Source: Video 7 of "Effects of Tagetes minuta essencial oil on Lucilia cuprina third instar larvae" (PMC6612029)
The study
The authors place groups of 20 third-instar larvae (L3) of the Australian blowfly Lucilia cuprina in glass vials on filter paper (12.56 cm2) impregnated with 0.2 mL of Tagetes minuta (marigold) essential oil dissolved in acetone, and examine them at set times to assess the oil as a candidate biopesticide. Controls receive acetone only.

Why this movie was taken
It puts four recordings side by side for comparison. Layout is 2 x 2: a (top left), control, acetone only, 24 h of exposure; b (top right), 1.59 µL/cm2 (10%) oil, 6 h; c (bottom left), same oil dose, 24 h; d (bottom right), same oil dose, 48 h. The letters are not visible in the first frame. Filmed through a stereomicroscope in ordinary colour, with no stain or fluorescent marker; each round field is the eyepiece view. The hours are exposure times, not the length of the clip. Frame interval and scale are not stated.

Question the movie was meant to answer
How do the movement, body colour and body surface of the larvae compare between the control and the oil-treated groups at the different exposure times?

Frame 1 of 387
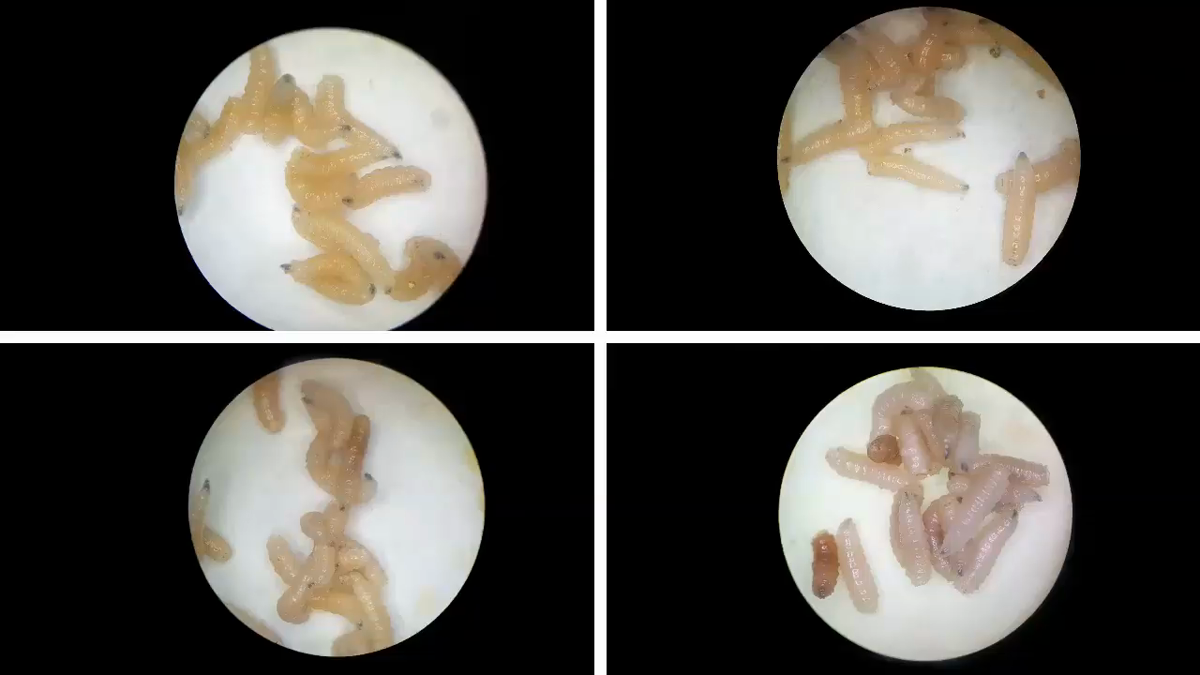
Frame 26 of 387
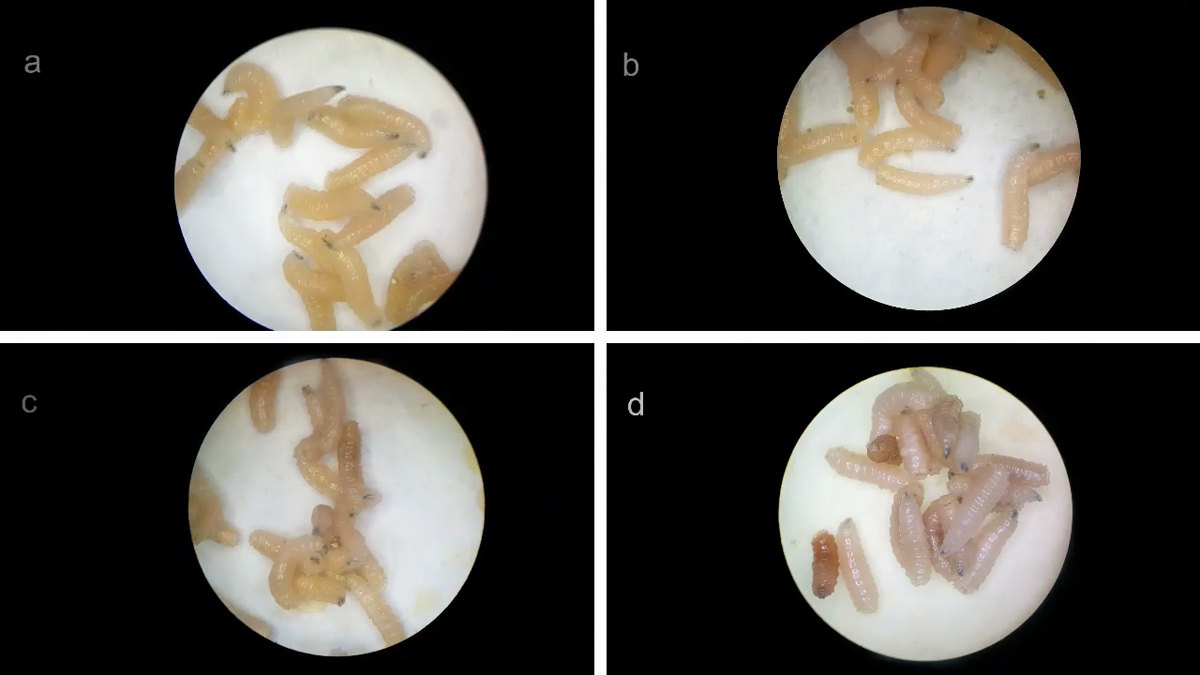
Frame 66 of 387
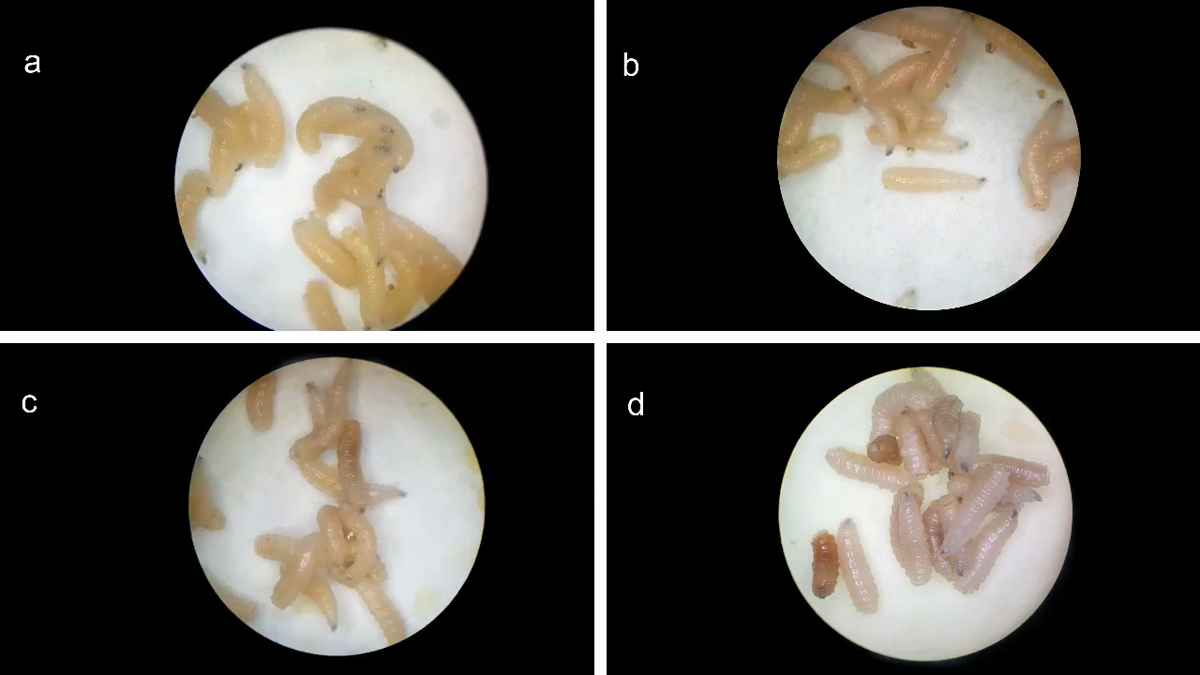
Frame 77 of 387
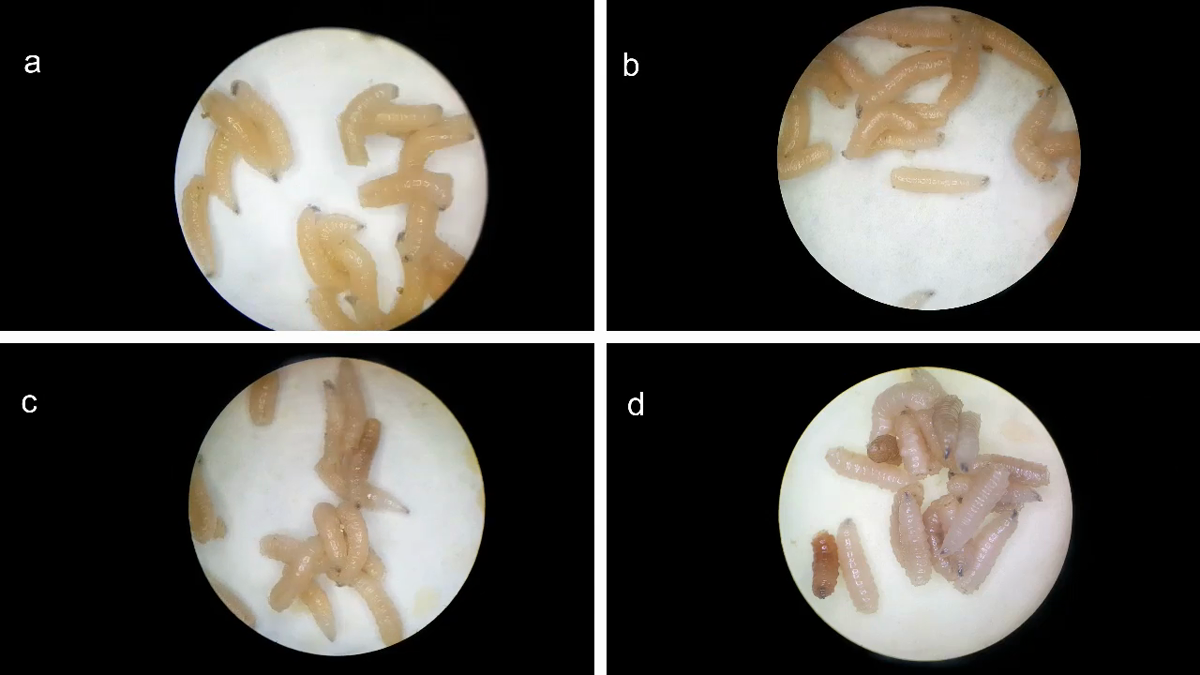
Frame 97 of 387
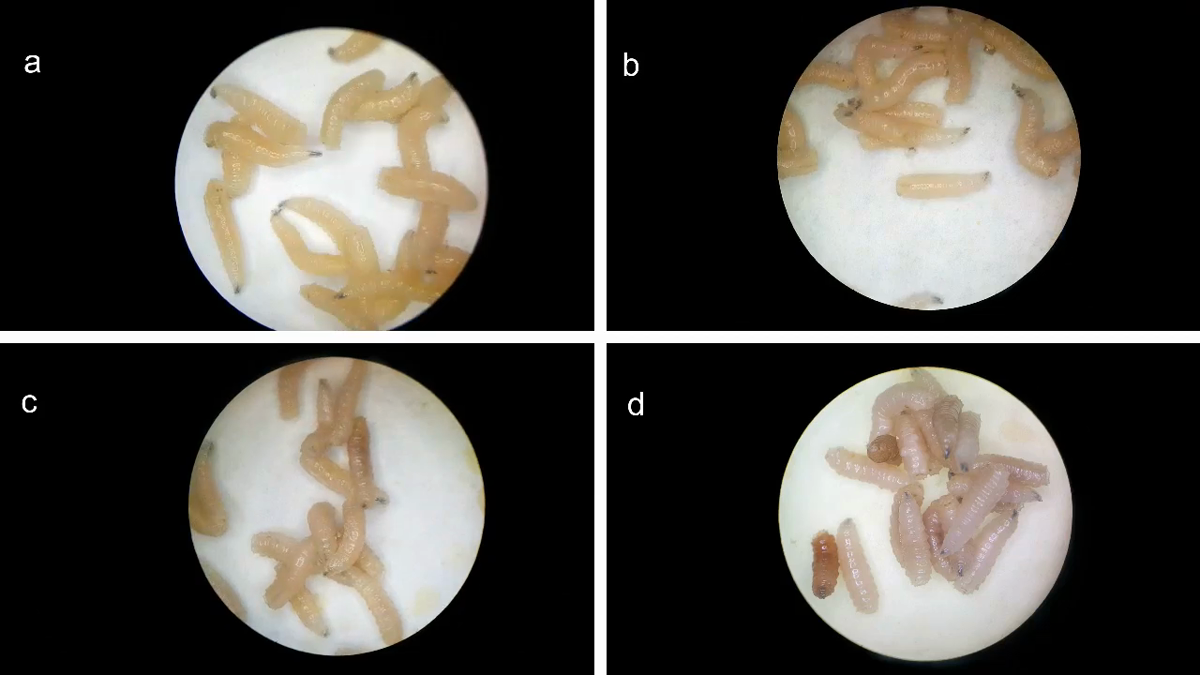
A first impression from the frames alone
Two brown, contracted bodies among pinkish larvae: failed pupariation or melanised larvae. Seen: two bodies are sharply browner than the rest. The side-on one is shorter than its neighbour, unevenly brown and grooved or notched, and neither moves. Established: normal pupariation gives a shortened, smooth, tanned barrel, while injury and dying tissue can melanise through phenoloxidase. Inference: the oil may have met a few animals at the start of pupariation and uncoupled tanning from normal shape formation, or triggered whole-body melanisation. Two distinct body states in one vial suggest that stage or individual response matters. Ordinary early puparia seen poorly cannot be excluded.

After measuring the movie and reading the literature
Oil-treated maggots brown as badly formed pupal cases
After two days on marigold oil, two of roughly eighteen motionless blowfly maggots in one dish had turned brown, and the one visible from the side had shortened about as much as a normal pupal case but stayed rough and unevenly coloured, possibly because it was poisoned while starting to pupate.

The tests that would decide this case cannot be run here: nobody dissected the brown bodies, tested their hardness, watched them before 48 h or followed them after. There is one treated dish at 48 h and one control dish. What follows is what the pixels allow.

A fly maggot pupates inside its last larval skin, which shortens, smooths into a barrel, hardens and browns (established; PMC5412940 abstract). In the 48 h oil recording, two of roughly 16-18 visible bodies are brown. Only one lies side-on. It is about 28 lightness units darker than the pale larva touching it. It is not a wholly separate class by darkness: a dusky larva in the same dish is about as dark but less red, and a pinkish one is in between. None of the bodies measured moves, so stillness is not special to the brown ones.

The best comparison is the 48 h acetone control, which holds one smooth orange puparium among crawling larvae. With similar field diameters, that puparium is about 0.21 by 0.085 of the field and the side-on brown body about 0.225 by 0.085. So this animal shortened almost as far as a normal puparium. Its outline did not smooth: its free edge deviates by 1.06-1.09 px from a smooth curve, against 0.42-0.45 px for its pale neighbour and 0.14-0.30 px for the control puparium. An earlier whole-outline measure, contaminated by shadow, had shown no difference. The body is also less orange than the control. One end is paler in yellow, but so is one end of the control.

I lean to pupariation begun and not properly completed, about 60%, for one body; the end-on one can be matched by colour only. Death with browning and shrinkage is the main rival, about 32%, and the intermediate shades favour it; the same group reports progressive darkening of dying larvae on turmeric oil. The first reader's 'tanning uncoupled from shape' is too wide, since shortening occurred. That the oil caused the poor form, and how, is untested.

There is no independent repeat. mmc6 is the same recording, and the bodies are not seen in viewed frames of the 24 h control, 6 h oil or 24 h oil movies, which are earlier times and so do not test 48 h frequency.

The paper's text reports colour change, cuticle damage and death, but not these bodies; it has no figures and its companion paper was not available. The nearest paper opened reports segmented puparia, not rounded at the ends, in house flies and blow flies on a plant extract. What remains new is a single example in another oil and species.

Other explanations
(1) Death followed by browning/melanisation and shrinkage, about 32%. For: the same group reports progressive darkening of dying L3 with turmeric oil at the same dose; intermediate shades exist here. Against: most of the dish died pale, and contraction reaches puparial size.
(2) Ordinary early puparium, or an individual oddity unrelated to oil, about 7%. For: tanning takes hours, the control puparium also has a less yellow end, and only one control puparium exists. Against: free-edge roughness 1.06-1.09 vs 0.14-0.30 px.
(3) Lighting, focus or compression, about 1%. Against: colour and edge differ from a touching neighbour in the same frames and are stable over 4 frames.
The first reader's claim that tanning was uncoupled from shape is narrowed: the measurable body did shorten; what is lacking is smoothing and full orange colour. Whole-body melanisation is not excluded.

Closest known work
Nearest, opened: PMC10514196. Third-instar Musca domestica and Chrysomya megacephala given Stemona root extract, directly or on filter paper, show segmented, curved, brownish-black puparia not round at both ends, without adult emergence; acetone controls are barrel-shaped. Same: fly L3, botanical contact test, brown segmented bodies, acetone control. Differs: species, extract, curvature, and follow-up to emergence. Left as new: only a single side-on example in another oil and species, without follow-up.
PMC6251368 (opened): same group, L. cuprina, Curcuma oil at 1.59 uL/cm2, progressive darkening and death; no shortening or pupal form mentioned.
PMC6657013 (passages opened): the same in Cochliomyia macellaria.
PMC8184853 (passages) and PMC5226733 (passages): Drosophila puparia of abnormal shape, including tanned ones with defective anterior retraction; genetic, and elongated rather than contracted.

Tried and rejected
Segmentation that merged the body with its neighbour was redone and checked by row and edge profiles. A check returned nothing. Whole-contour roughness failed to separate the bodies and was replaced by the free-edge test. Solidity (0.92 vs 0.96-0.98) is shadow-contaminated and not used. A brown-patch detector also fired on mmc3, mmc4 and mmc5 (shade, overlap or tan larva), so its counts are not used and absence rests on viewing. A larva in mmc5 with a tan rear half (rear 57/12/38, front 71/7/21) is elongated and changes position; it is not counted as a repeat or a precursor.

